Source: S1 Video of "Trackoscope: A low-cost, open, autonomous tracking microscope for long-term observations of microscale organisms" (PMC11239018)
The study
The authors build a cheap two-axis microscope, with a Raspberry Pi camera and stepper motors, meant to follow single motile organisms across a large dish. The user selects an organism; OpenCV's CSRT tracker locates it in the image, and the motors are commanded when it leaves a central zone.

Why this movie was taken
To demonstrate the instrument and its interface with the ciliate Blepharisma japonicum. It opens with a title card. In the later layout, the interface is overlaid at upper left on an ordinary camera view of the instrument on a desk. The interface has the live microscope image (clock in red, 250 µm scale bar), a trajectory map in µm (green line, path; blue marker, current position) and control buttons below. No fluorescent marker or treatment is described; lighting is from an LED ring. A label reads 10 minute track, 32x video speed. The instrument shown looks like the authors' wooden version, but this is not stated; the objective is not given.

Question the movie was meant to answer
How does the Blepharisma move during the track, and how do the image, map and instrument behave meanwhile?

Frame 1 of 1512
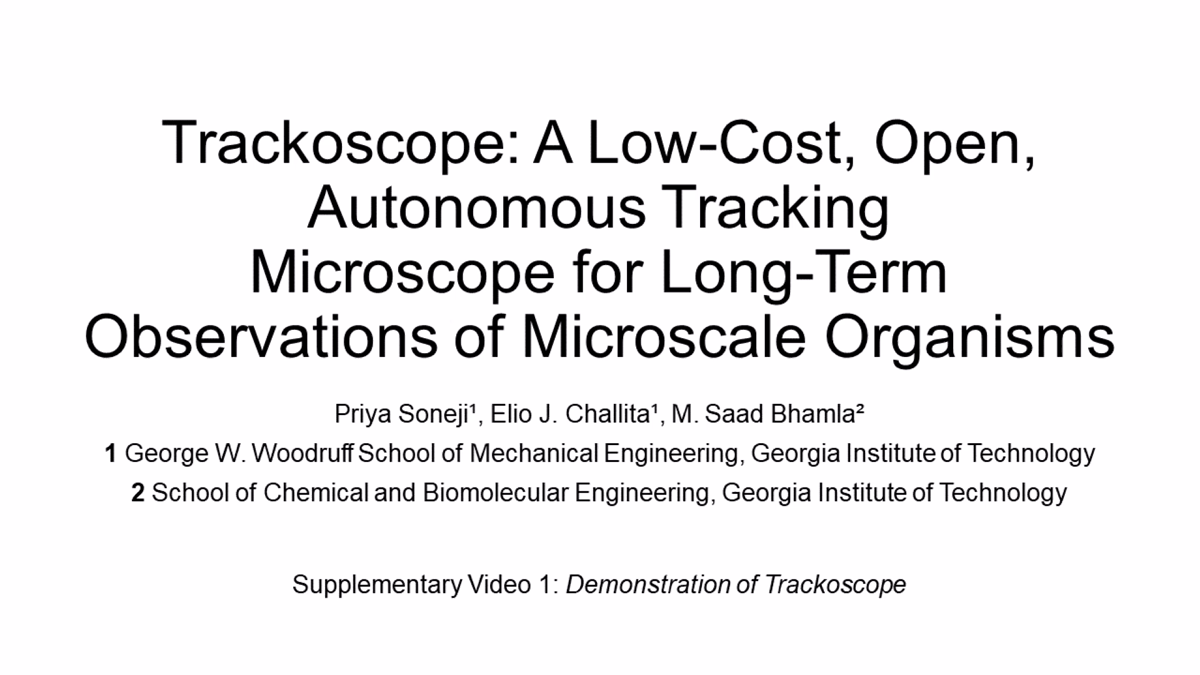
The organism to be followed is Blepharisma japonicum, a single-celled ciliate a few hundred micrometres long, but it is not visible yet: this frame is only the title card, so it tells us nothing about the cell's state.

From other work, Blepharisma swims with longitudinal rows of cilia, rotating about its long axis as it goes, while a band of membranelles beside the mouth drives food particles inward. A contractile vacuole at the rear expels water. Membrane depolarisation and calcium entry can reverse the ciliary beat, so the cell stops or backs up and then leaves in a new direction. Pigment granules under the cell surface carry blepharismin, a photoreceptor pigment; a sudden rise in light triggers this avoidance response, and strong light can harm the cell. The LED ring could therefore influence behaviour, though no light stimulus is described here.

The movie asks how one cell moves through open water over ten minutes, much farther than a single microscope field would cover. Because the stage or optics must move to keep the cell in view, its displacement has to be read from the trajectory map, while the live image should report posture, turning and pauses.

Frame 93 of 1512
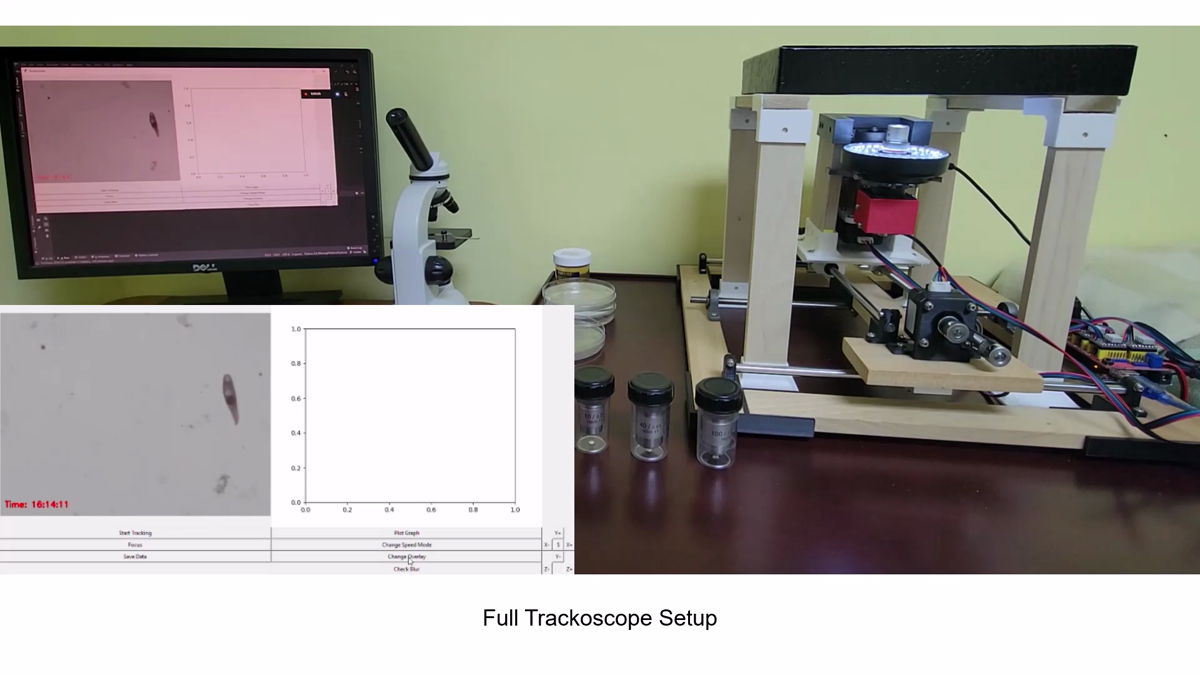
A Blepharisma is now in view, a single elongated cell lying free in the medium near one edge of the field. Its spindle-shaped body is extended rather than rounded or visibly damaged. One end is blunt and the other tapers to a narrow point, but the mouth and contractile vacuole are not resolved, so I would not yet call either end the front.

The cell stands out without any label because its body absorbs and scatters more light than the water. Blepharismin granules probably add to that darkness, along with dense cytoplasm and food vacuoles. A paler patch inside could be a vacuole, but its identity is uncertain.

This first view cannot show whether the cell is swimming or resting. The map is empty, with placeholder 0–1 axes, so no path is plotted at 16:14:11. That says nothing about whether the cell is moving. The lit LED ring exposes this light-sensitive species to light, but no response can be judged from one view.

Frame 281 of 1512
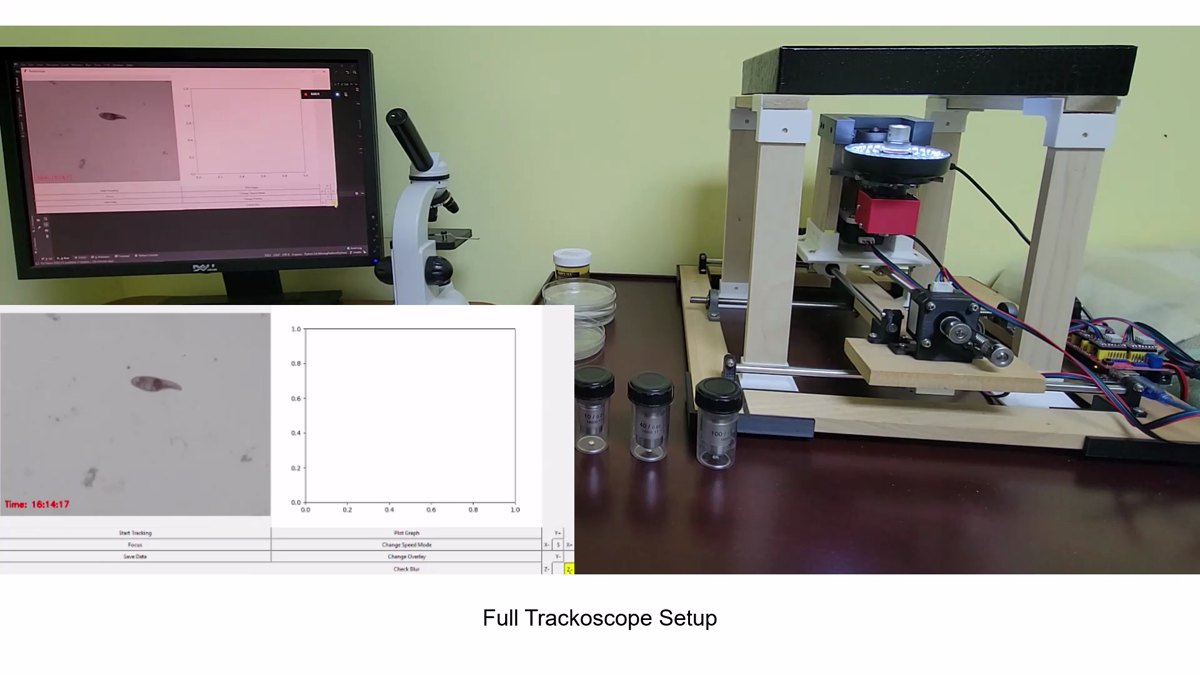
The Blepharisma is swimming, and it appears to back up, turn and set off again, as in a ciliate avoiding reaction. Measured against stationary debris, the cell first travels with its blunt end leading; over the next few seconds its long axis swings by roughly 70°, and by 16:14:17 it is moving narrow end first, at about a quarter of a body length per second. In this genus the narrow, beaked end is the front and the rounded end carries the contractile vacuole, so the first phase is probably brief reverse swimming.

Calcium entry probably reversed the ciliary beat, and the forward stroke returned as calcium was pumped out. The trigger is unknown: the backward motion precedes any shift of the field, so stage movement did not start it, and the LED light shows no evident change.

The cell's brief disappearance is not its own doing, because the debris shifts with it. The map remains empty, so the tracked run has probably not started.

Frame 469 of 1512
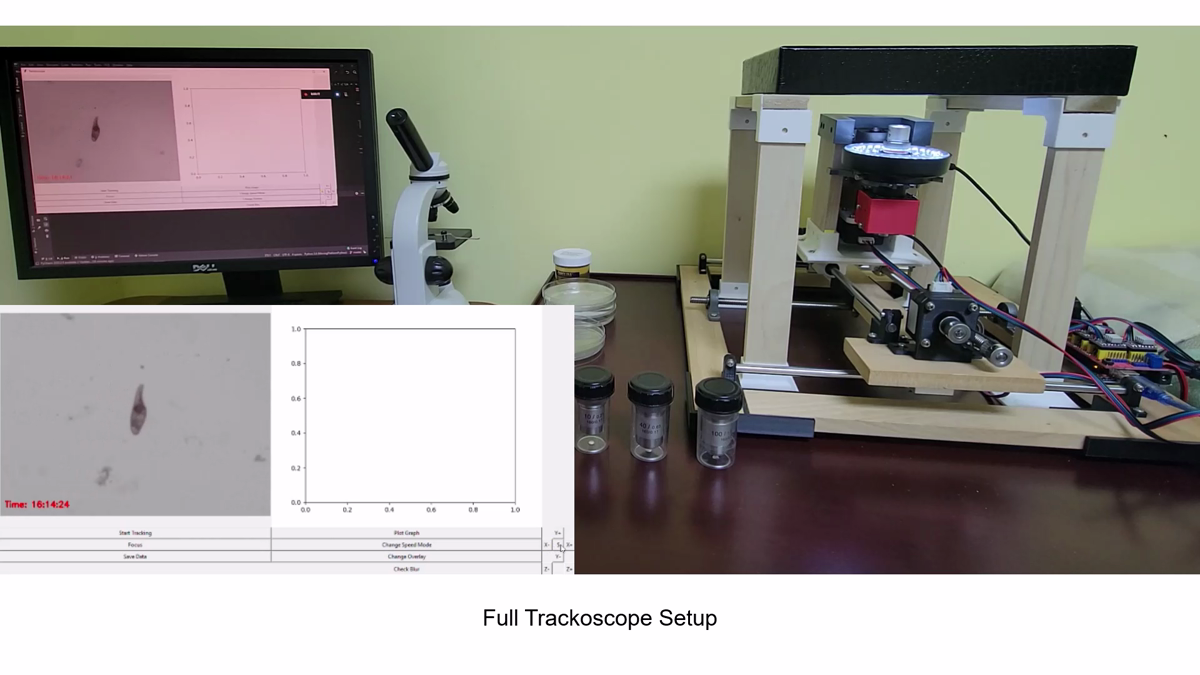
The Blepharisma stops advancing and goes into reverse a second time, turning as it backs. Measured against the debris, it swims narrow end first until about 16:14:19, slowing. It then travels blunt end first for roughly one body length by 16:14:24, while its long axis swings steadily through about 90°. The surrounding particles keep their spacing, so this is the cell's own movement rather than flow. Its body stays extended, so reversed or reoriented ciliary beating, probably calcium-driven, explains the retreat better than contraction. Stronger beating on one side may produce the turn.

Unlike the first reversal, this one begins around the time of a large shift of the field. A mechanical disturbance from the moving instrument is therefore a possible trigger, but the cell was already slowing, and spontaneous reversal or contact with something unseen remains possible. The light shows no obvious change.

The map is still empty, so the field shifts are probably manual centring before tracking. No renewed forward run is visible yet.

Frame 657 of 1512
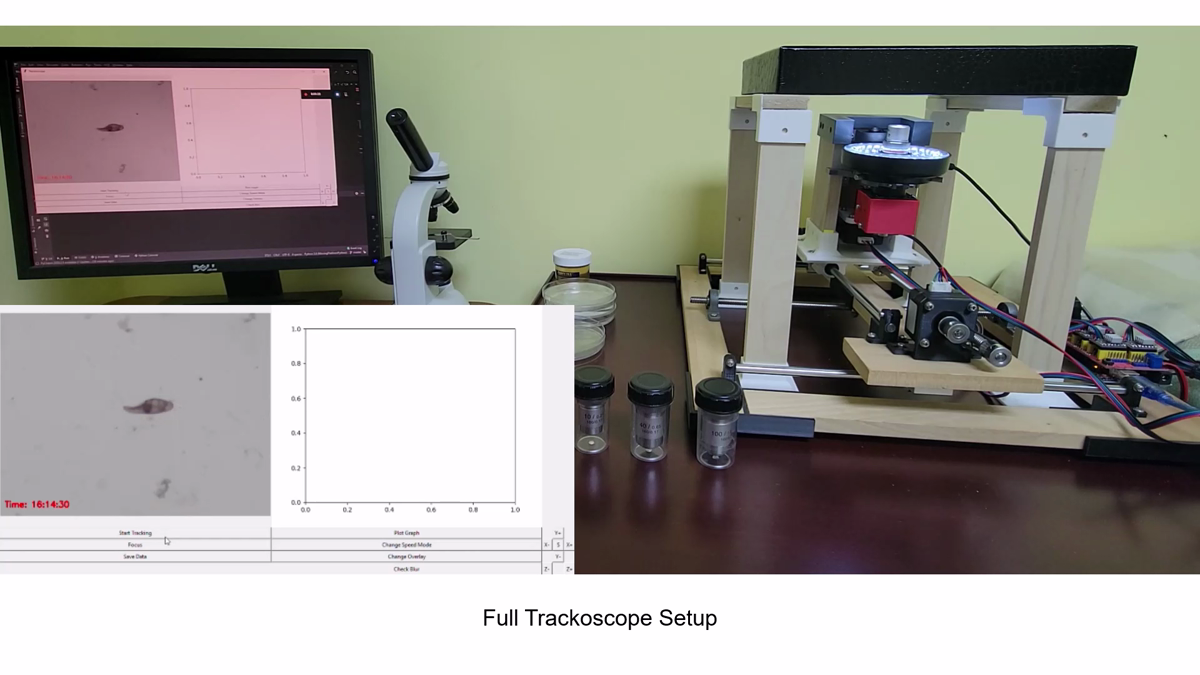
The Blepharisma completes its second avoiding-type manoeuvre: it stops backing, pivots, and swims off narrow end first. Between 16:14:24 and about 16:14:26 it barely changes position against the debris while its long axis turns. It then advances roughly a body length by 16:14:30, faster at first and slower later, ending about 90° from its starting heading.

Renewed forward travel implies that the cilia are again beating in their usual direction, probably as internal calcium falls. The turn with little displacement suggests unequal beating around the cell, perhaps with the membranelle band contributing. The front end's curve changes as the cell advances, which could be flexing or rotation about the long axis; these views do not separate them.

Another large field shift occurs during the pivot, yet no new reversal follows, so stage movement does not reliably trigger one. The map is still empty and the cursor moves from the direction buttons toward Start Tracking, supporting manual centring.

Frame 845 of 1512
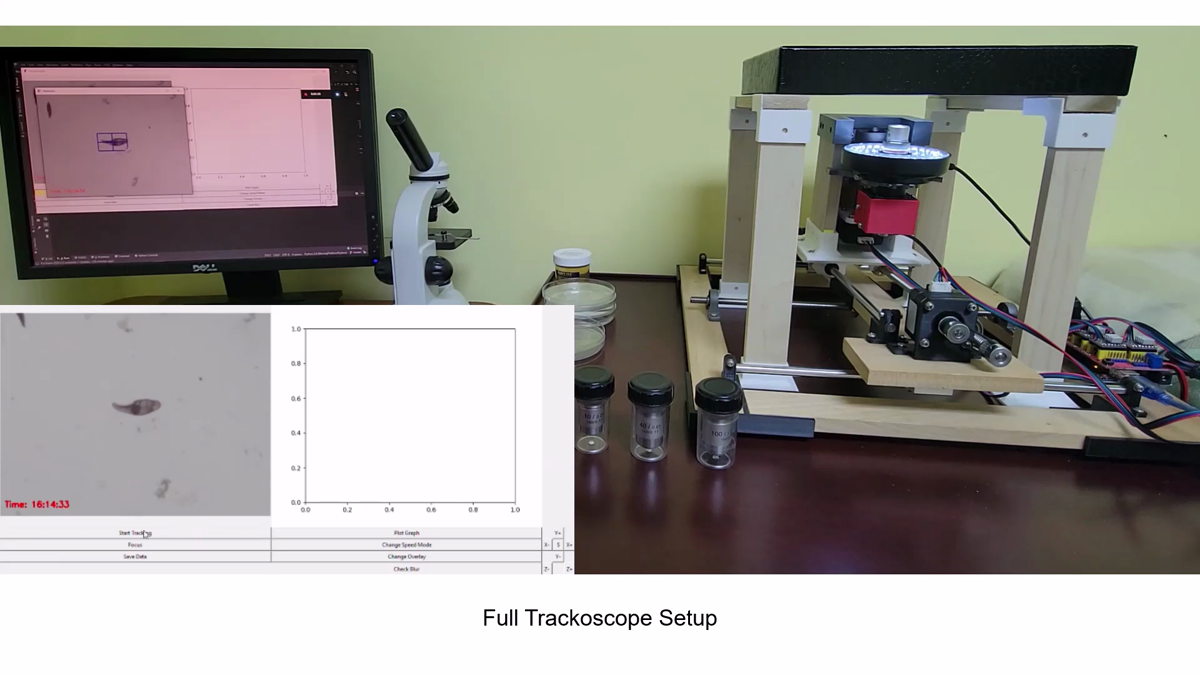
The Blepharisma keeps swimming narrow end first but only creeps, covering about a quarter of a body length against the debris between 16:14:30 and 16:14:33. That is about a third of its earlier forward speed. Ciliary beating is still net forward, with no third reversal. Slow travel after a turn could mean weaker or less coordinated beating, or browsing while the membranelles feed; neither is resolved.

The front end, which had curved one way, now curves the other, while the paler region in the rear half becomes clearer. Rotation about the long axis would explain both, though bending of the flexible front could also contribute.

A second dark, elongated body enters at the field's edge while the debris stays in place, so it is probably another swimming cell, perhaps a second Blepharisma.

The cell's final stillness is not a pause: the live image freezes at 16:14:33 while the user boxes this cell as the target. The map remains empty, so no tracked path is plotted yet.

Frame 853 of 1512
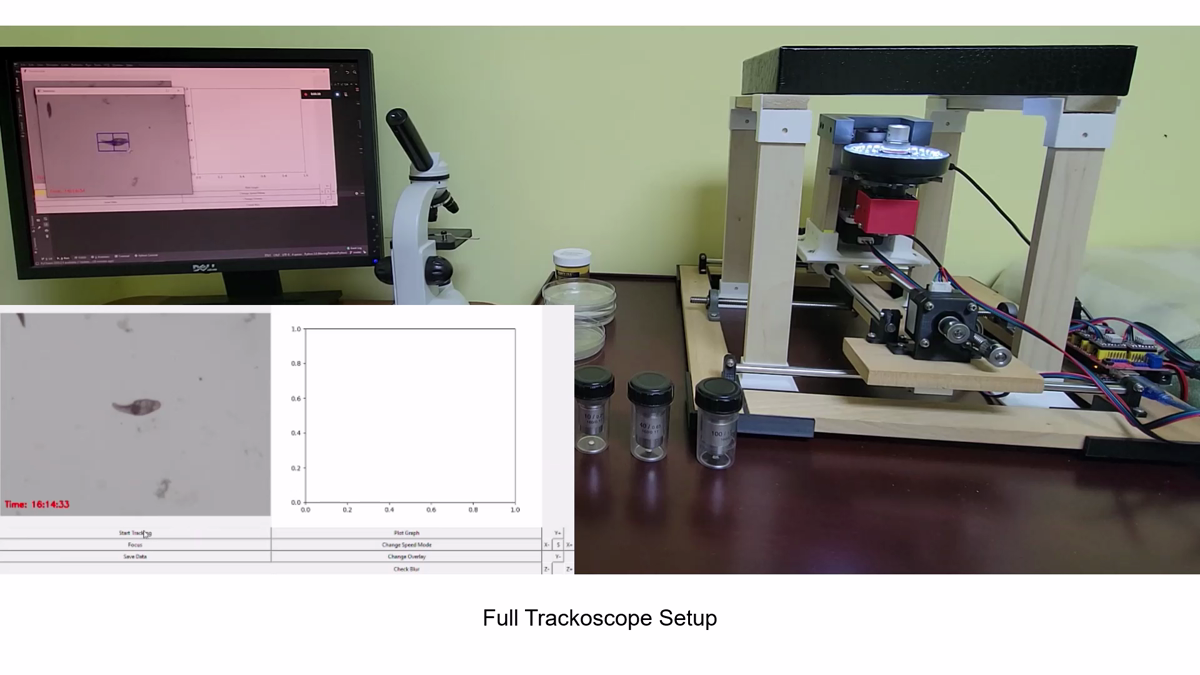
The Blepharisma's behaviour goes unobserved over this interval: the clock stays at 16:14:33, and the cell, the debris and the second elongated body at the field's edge all hold exactly the same positions. Two independent swimmers and their surroundings stopping together with the clock points to a held image rather than resting cells, so this stillness says nothing about ciliary beating. On the monitor, the selection box still encloses the same cell and the map is empty, so no tracked path has been plotted.

The real cell is probably still moving while the picture is held. Any change in its position or heading when the live image returns could therefore reflect swimming that was not recorded, and should not be read as a sudden dart or turn.

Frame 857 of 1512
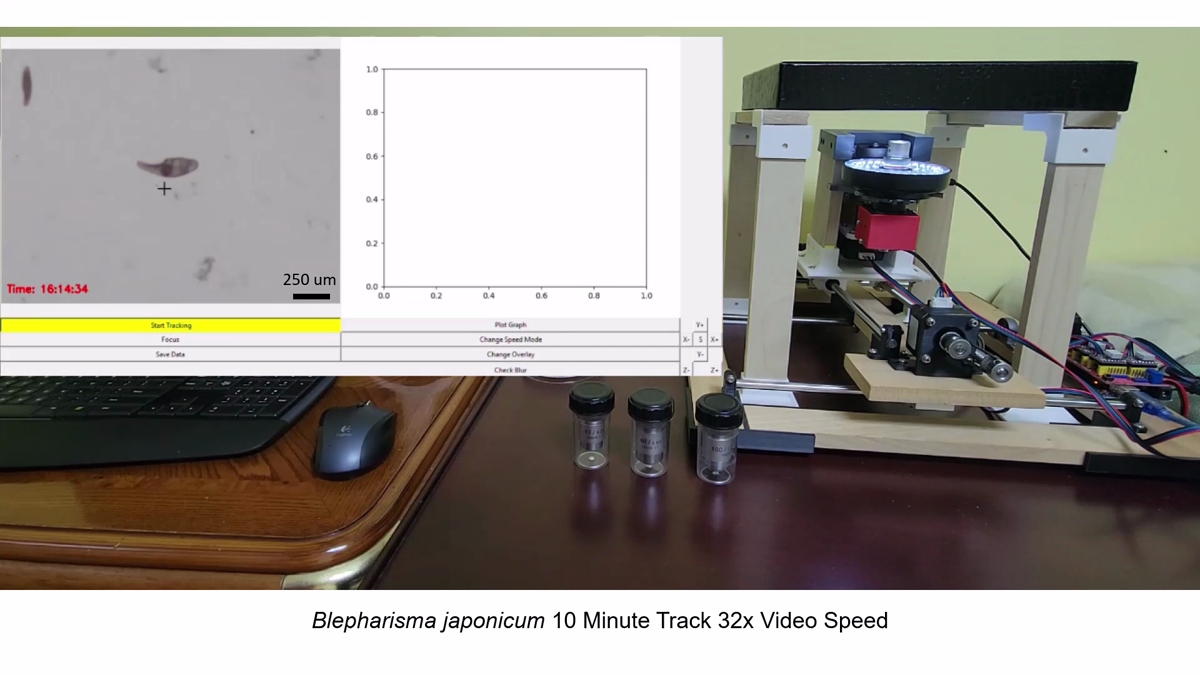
The Blepharisma appears to have kept creeping rather than reversing: when a new view appears at 16:14:34, its narrow front still points the same way and it lies near the same debris. Any forward displacement is under a tenth of a body length, close to measurement error. That fits slow swimming with the ciliary beat still net forward, though a brief pause cannot be excluded. The dark and pale regions inside have a changed outline, perhaps as the cell turns about its long axis. A selection crosshair lies over the picture, so this is probably a single updated view rather than continuous observation.

The newly added scale bar makes the cell roughly 400 µm long, so its earlier faster run was about 100 µm/s and its creep about 30–40 µm/s. The second elongated body, probably another ciliate, remains at the field's edge; it is shorter, about 270 µm.

Start Tracking is now highlighted, but the map is still empty. Playback is labelled 32x from here, so abrupt-looking turns must be judged by the clock.

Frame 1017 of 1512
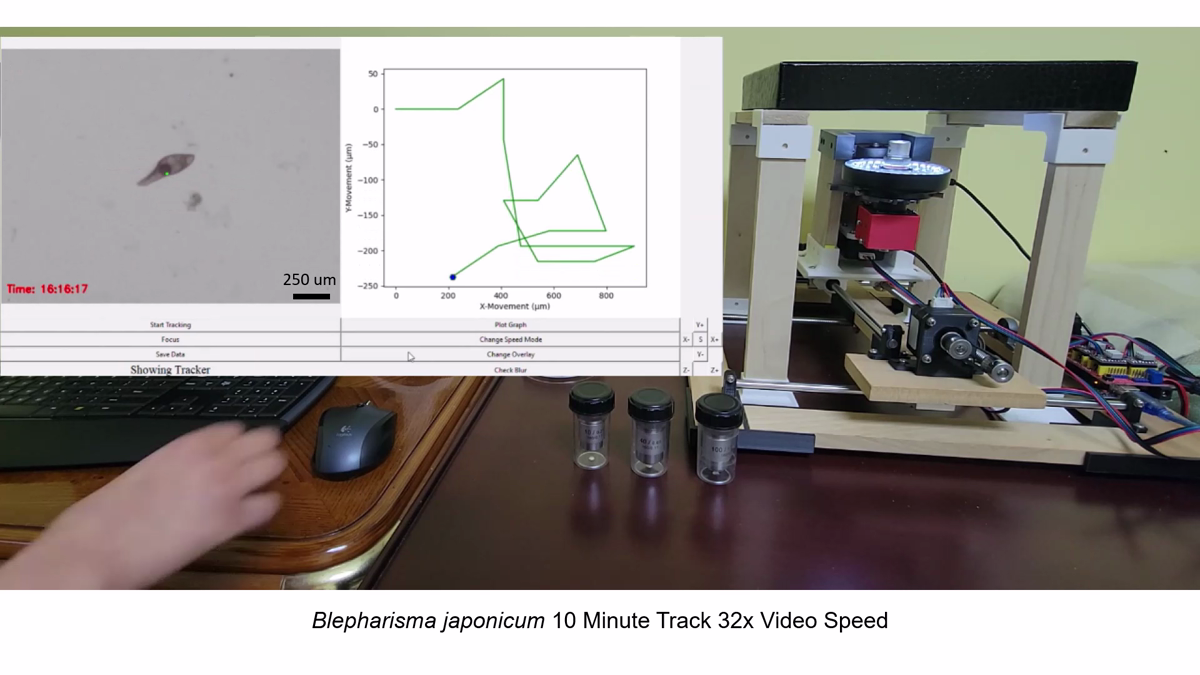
The Blepharisma searches a small area, repeatedly backing, turning and setting off again rather than leaving it. By 16:16:17 the map sums to roughly 2.6 mm of path, yet the cell ends only about 0.3 mm from the start. Movement past the debris, judged by the live scale bar, is larger: about 6 mm, at roughly 40 µm/s until 16:15:20 and nearly 80 µm/s afterwards. The map omits swimming inside the central zone, and its scale seems smaller than the live one.

Several turns begin with the blunt end leading, as in an avoiding reaction. The cell retreats most of a body length while swinging round by 16:14:51, backs again by 16:15:36 after its front passes close to a debris clump, and retreats about a body length by 16:16:08. Briefly reversed ciliary beating is therefore the likely start of these turns; touch could have prompted the second. At 16:15:47 the cell has already swum about 0.8 mm back, narrow end first, while the map marker still sits at the far end of that leg, so the map also lags.

The second, shorter body crossed about 0.7 mm by 16:14:37, confirming it swims. The tracked cell barely moved meanwhile, so its slowness then is not simply imposed by shared light or medium.

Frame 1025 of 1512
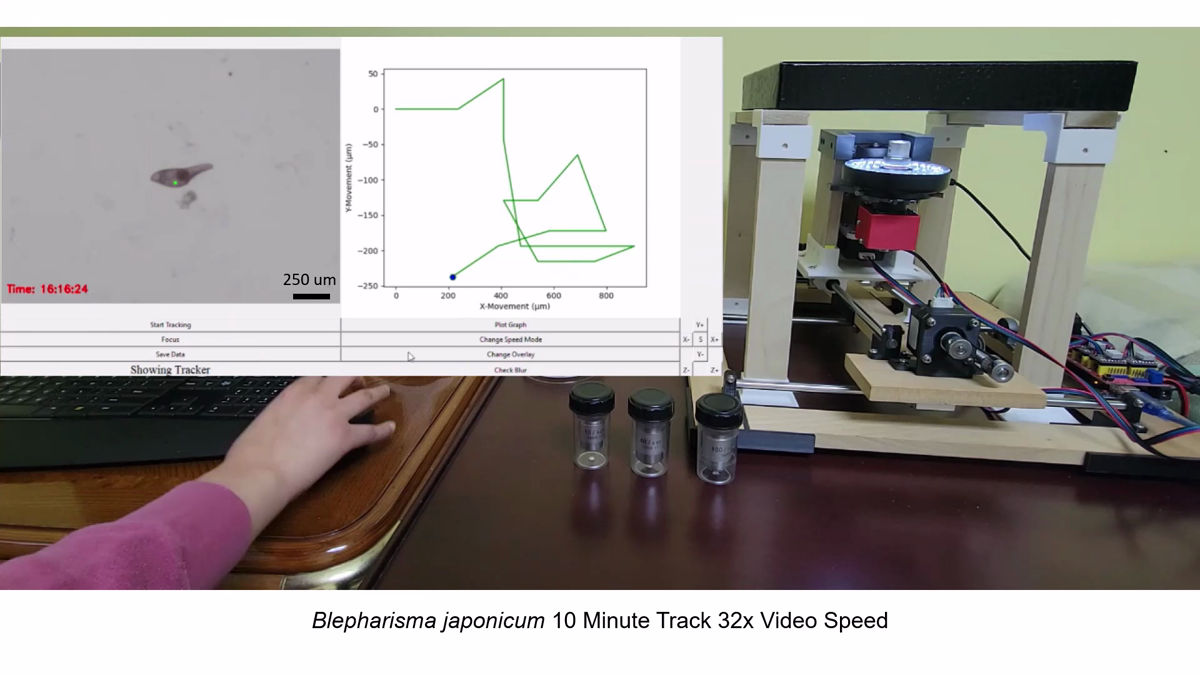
The Blepharisma turns almost completely around on the spot, so that its narrow front, which had been aligned with its last plotted leg, now points back roughly along it. The front swings about 75° by 16:16:21 and another 90° by 16:16:24, always in the same sense. Against nearly stationary debris, the cell's middle moves less than about 100 µm in the first phase, then nearly half a body length in the new direction.

This pivot probably reflects unequal ciliary beating around the body, perhaps aided by the membranelle band, followed by renewed forward swimming. No clear backing is visible, unlike in several earlier turns, though a brief reversal could be missed. The field barely shifts, so a stage correction is an unlikely trigger, and the light looks unchanged. The front passes close to a debris clump, but contact is not resolved.

The map does not change, confirming that such turns go unplotted and the plotted path underestimates the cell's activity.

